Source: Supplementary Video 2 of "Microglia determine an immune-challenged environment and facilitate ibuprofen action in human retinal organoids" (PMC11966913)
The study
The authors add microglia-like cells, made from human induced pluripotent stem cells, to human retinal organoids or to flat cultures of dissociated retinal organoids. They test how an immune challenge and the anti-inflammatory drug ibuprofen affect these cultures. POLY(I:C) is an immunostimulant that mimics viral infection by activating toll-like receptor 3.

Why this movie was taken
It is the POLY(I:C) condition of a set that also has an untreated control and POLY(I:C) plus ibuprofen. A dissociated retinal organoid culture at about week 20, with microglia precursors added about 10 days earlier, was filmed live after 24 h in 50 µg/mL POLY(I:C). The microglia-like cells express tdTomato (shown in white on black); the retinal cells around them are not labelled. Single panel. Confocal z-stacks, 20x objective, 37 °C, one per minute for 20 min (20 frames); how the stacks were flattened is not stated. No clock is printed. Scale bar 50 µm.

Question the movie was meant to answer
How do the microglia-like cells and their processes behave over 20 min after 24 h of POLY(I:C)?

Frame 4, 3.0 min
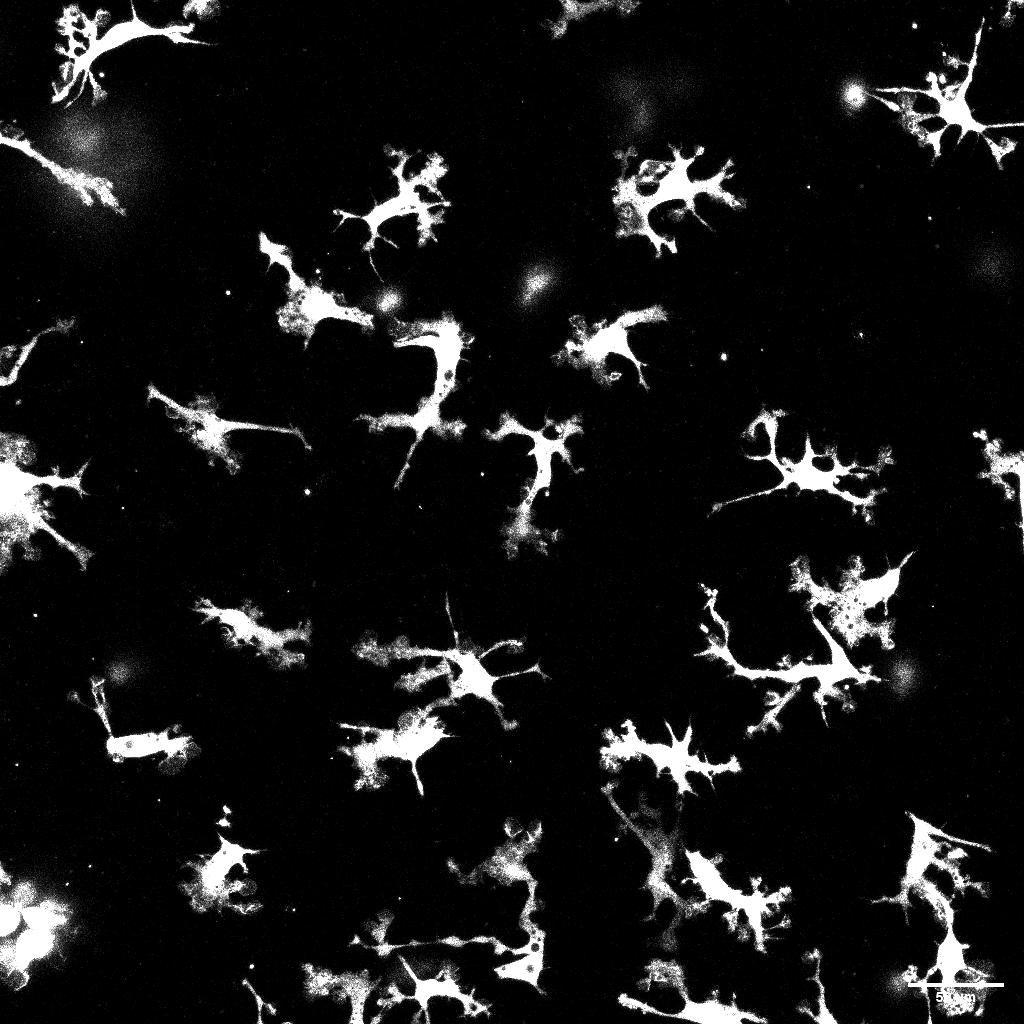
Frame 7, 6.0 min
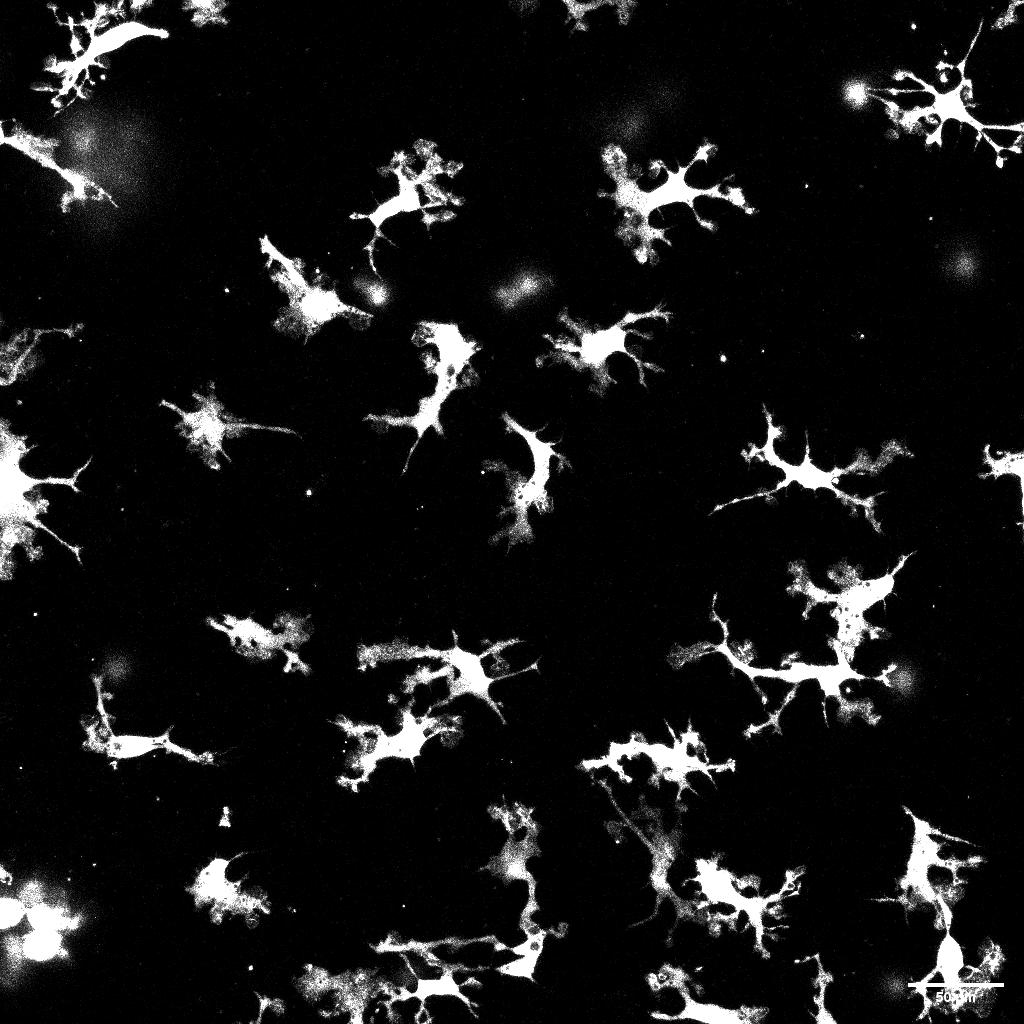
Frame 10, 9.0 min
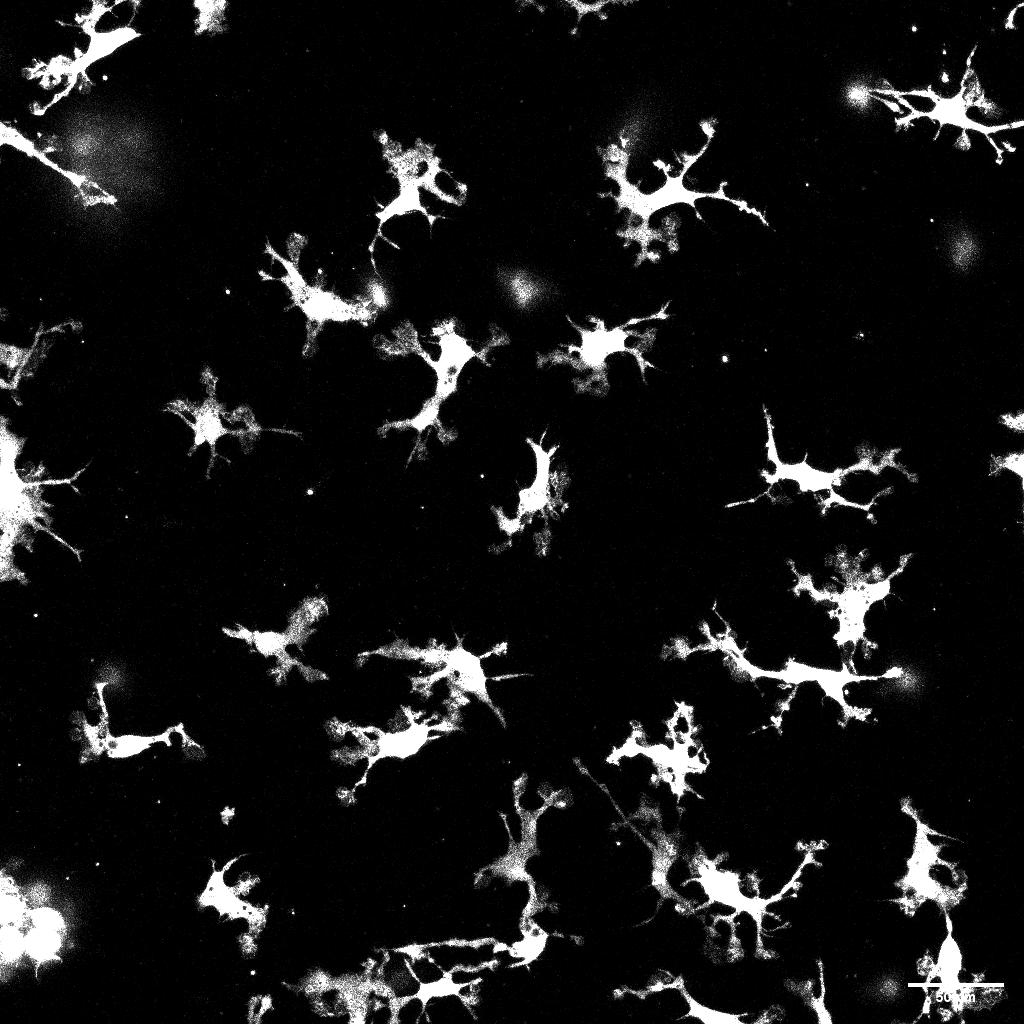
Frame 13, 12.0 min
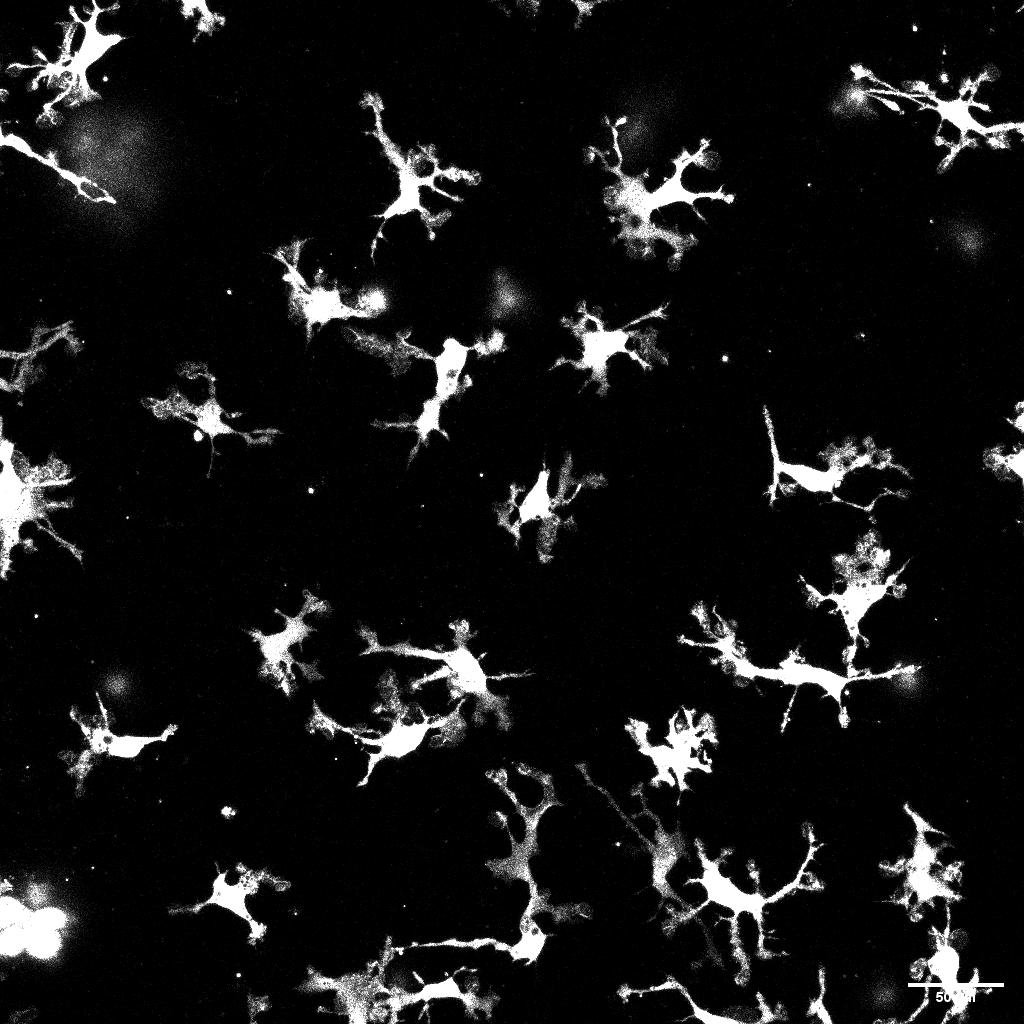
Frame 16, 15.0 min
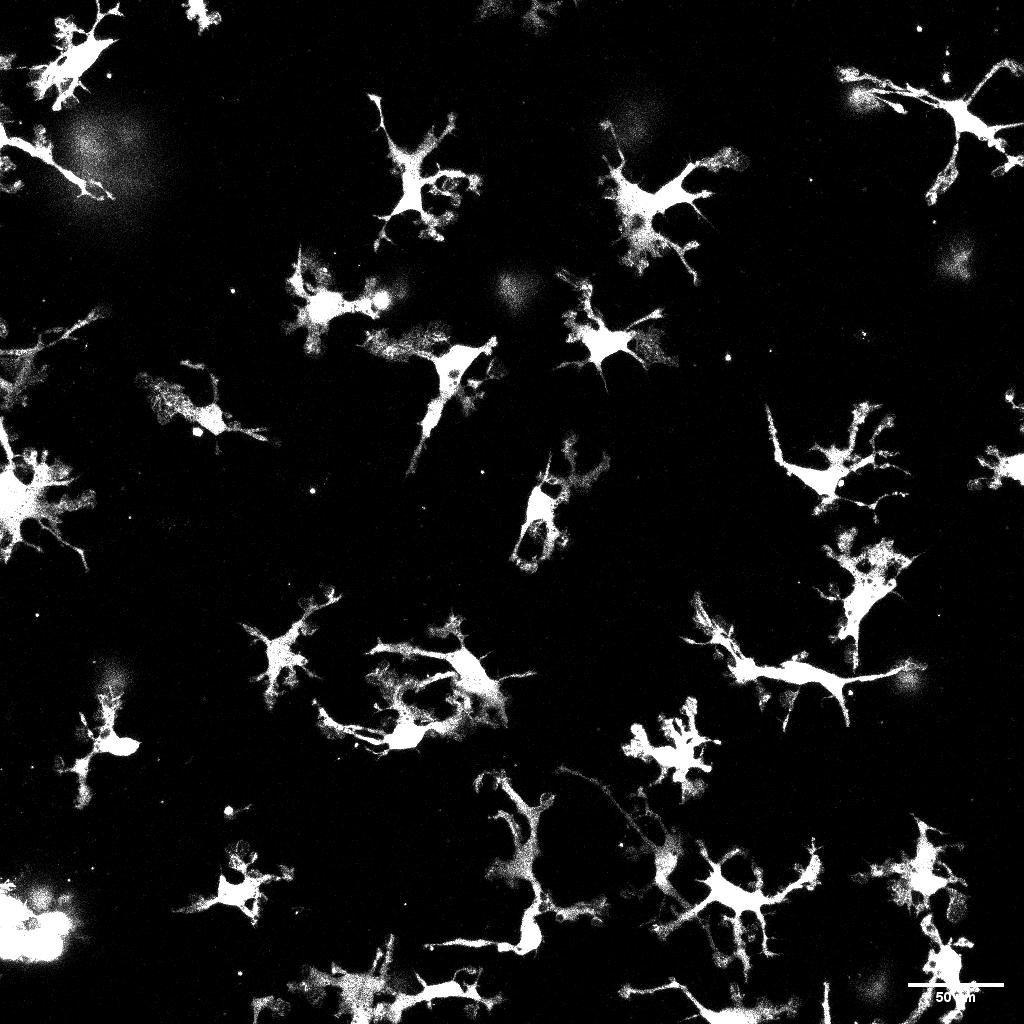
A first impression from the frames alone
A piece of microglia-like cell about 10 µm across separates, stays put, then makes its own process. The frames show an upper arm losing visible continuity with its tip by 2 min. The body then moves away while the piece holds its position, rounds up, and from about 13 min puts out and reshapes a thin process. A passive fragment would be expected to stay inert or break up. A nucleus-free fragment that keeps remodelling would be inferred to be a motile cytoplast, known from other migrating leukocytes. Near the end the parent cell points a prong back toward it, so the separation may be reversible. The main alternative is a thread that is too thin, too dim or out of depth to resolve.

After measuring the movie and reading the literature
A detached microglial piece keeps moving alone
In one culture treated with a virus-mimicking stimulant, a single piece of a human microglia-like cell, 8–10 µm across and probably without a nucleus, showed no visible link to any cell for 17 minutes, yet it grew an arm and moved most of its signal into it.

Microglia constantly extend and withdraw arms. Here one withdrawal may have cost a cell part of its arm. This is a single event: 1 of about 26 cell-sized objects in this movie, and none in the control (about 40) or ibuprofen (about 25) movies.

In frame 1 a hooked arm lies against a bright, elongated piece. One minute later the link is dim, and by 2 min it is near background. The cell withdraws; the gap grows to about 22 µm, then closes to about 9 µm as a prong returns, without contact before the film ends.

Arms often look broken because a thin stretch is too dim, so I used that as the control. Of 34 gaps that rejoined, 32 remained after excluding one out-of-focus cell and one matching error. All 32 lasted at most four frames and reached at most 4.5 µm; this piece stays apart for 18 frames. A path test finds nothing brighter than empty background across the gap in 17 of 18 frames, while the piece's own arm and the cell's fine fibres are visible. A finer thread hidden by the clipped black level remains possible.

The piece is not inert. It has two lobes, compacts by 11–12 min, then extends an arm, thins it, and extends again. Finally 65 % of its signal sits in the new lobe and its centre has moved about 6–9 µm after drift. So 'stays put' is true only for the first 12 min. Signal dips by a third before recovering, and saturation limits that measure.

Two parts of the first reading are untested. First, the nucleus: no dye was used. The piece is at most 6.2 µm wide, and 2.9–5.3 µm per lobe when stretched, against a minimum of 7.5 and a median of 16 µm for whole cells. A normal nucleus is unlikely, a small condensed one is not excluded. Second, birth: the frame-1 joint is a dip about 1 µm wide, at the resolution limit, so a fragment already free and merely touched would look the same. I therefore rate a free, self-moving piece at about 0.7, but a filmed pinching-off at only about 0.45. Cause and any link to POLY(I:C) are untested.

The paper uses the film for a surveillance index and reports no shed microglial pieces in the text or figures I examined. Motile nucleus-free neutrophils and active anucleate halves of cut leukocytes are known. What is left as new is one apparently spontaneous example in a human microglia-like cell. The raw stack, a nuclear dye and faster imaging would settle it.

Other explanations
1. A fragment already free before filming and only touched by the hooked arm: about 0.25. For: frame-1 dip about 1 µm wide at the resolution limit, side-by-side hooked contact. Against: nothing decisive; arm and piece part as the cell withdraws. It would still be a motile fragment, but with no filmed birth.
2. Still tethered by an unresolved thread: about 0.18. For: clipped black level, unstated projection, and frame 3 slightly above its controls. Against: 17 of 18 frames no brighter than controls while fine fibres are visible.
3. Tip of another cell at a different depth: about 0.05. Against: sharp throughout, whereas out-of-focus cells give broad haze. The partial signal dip at frame 16 is weakly for it.
4. Debris, apoptotic body or a tiny dying cell with a condensed nucleus: about 0.07. For: size alone does not exclude it. Against: debris here is round and still, while this extends, withdraws and branches.
5. Migrasome: unlikely; a microscale vesicle on a retraction fibre (abstracts only), not an 8–10 µm body making arms.
6. Drift, saturation or compression artefact: rejected.

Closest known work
Nearest opened: PMC13419584 (preprint): neutrophil cytoplasts without nuclear signal in inflamed mouse lung change shape and migrate, with earlier motile cytoplasts cited. Same: nucleus-free leukocyte body stays motile. Differs: neutrophils; nucleus loss by the cell, not a piece split from an arm.
PMC4552846 (opened): human leukocytes cut by microneedle; the anucleate part blebs vigorously, the nucleate part migrates normally. Same: an active anucleate leukocyte fragment. Differs: cut by hand; blebs, not an arm.
Abstract or title only, not opened: PMC13572864 (microglial migrasomes in retinal disease), PMC5106501 (fragmented, dystrophic microglial processes in Alzheimer hippocampus), PMC10431918 (uropod detachment in neutrophils).
Left as new: one apparently spontaneous example in a human microglia-like cell.

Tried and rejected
First crop was too low and missed the piece. Thread search by contrast and by path test: none after frame 3–4. Many candidate crops in a check had x and y swapped and are not used as evidence; the main persistent candidates were re-viewed correctly in a check and the separation events in a check. Round bodies that became separate as neighbours moved off (main 943,77; ibuprofen 790,558) did not grow arms, so are not repeats. Rejoining: the prong returns to 8.9 µm without contact, so reversibility is untested. Treatment effect: not testable.

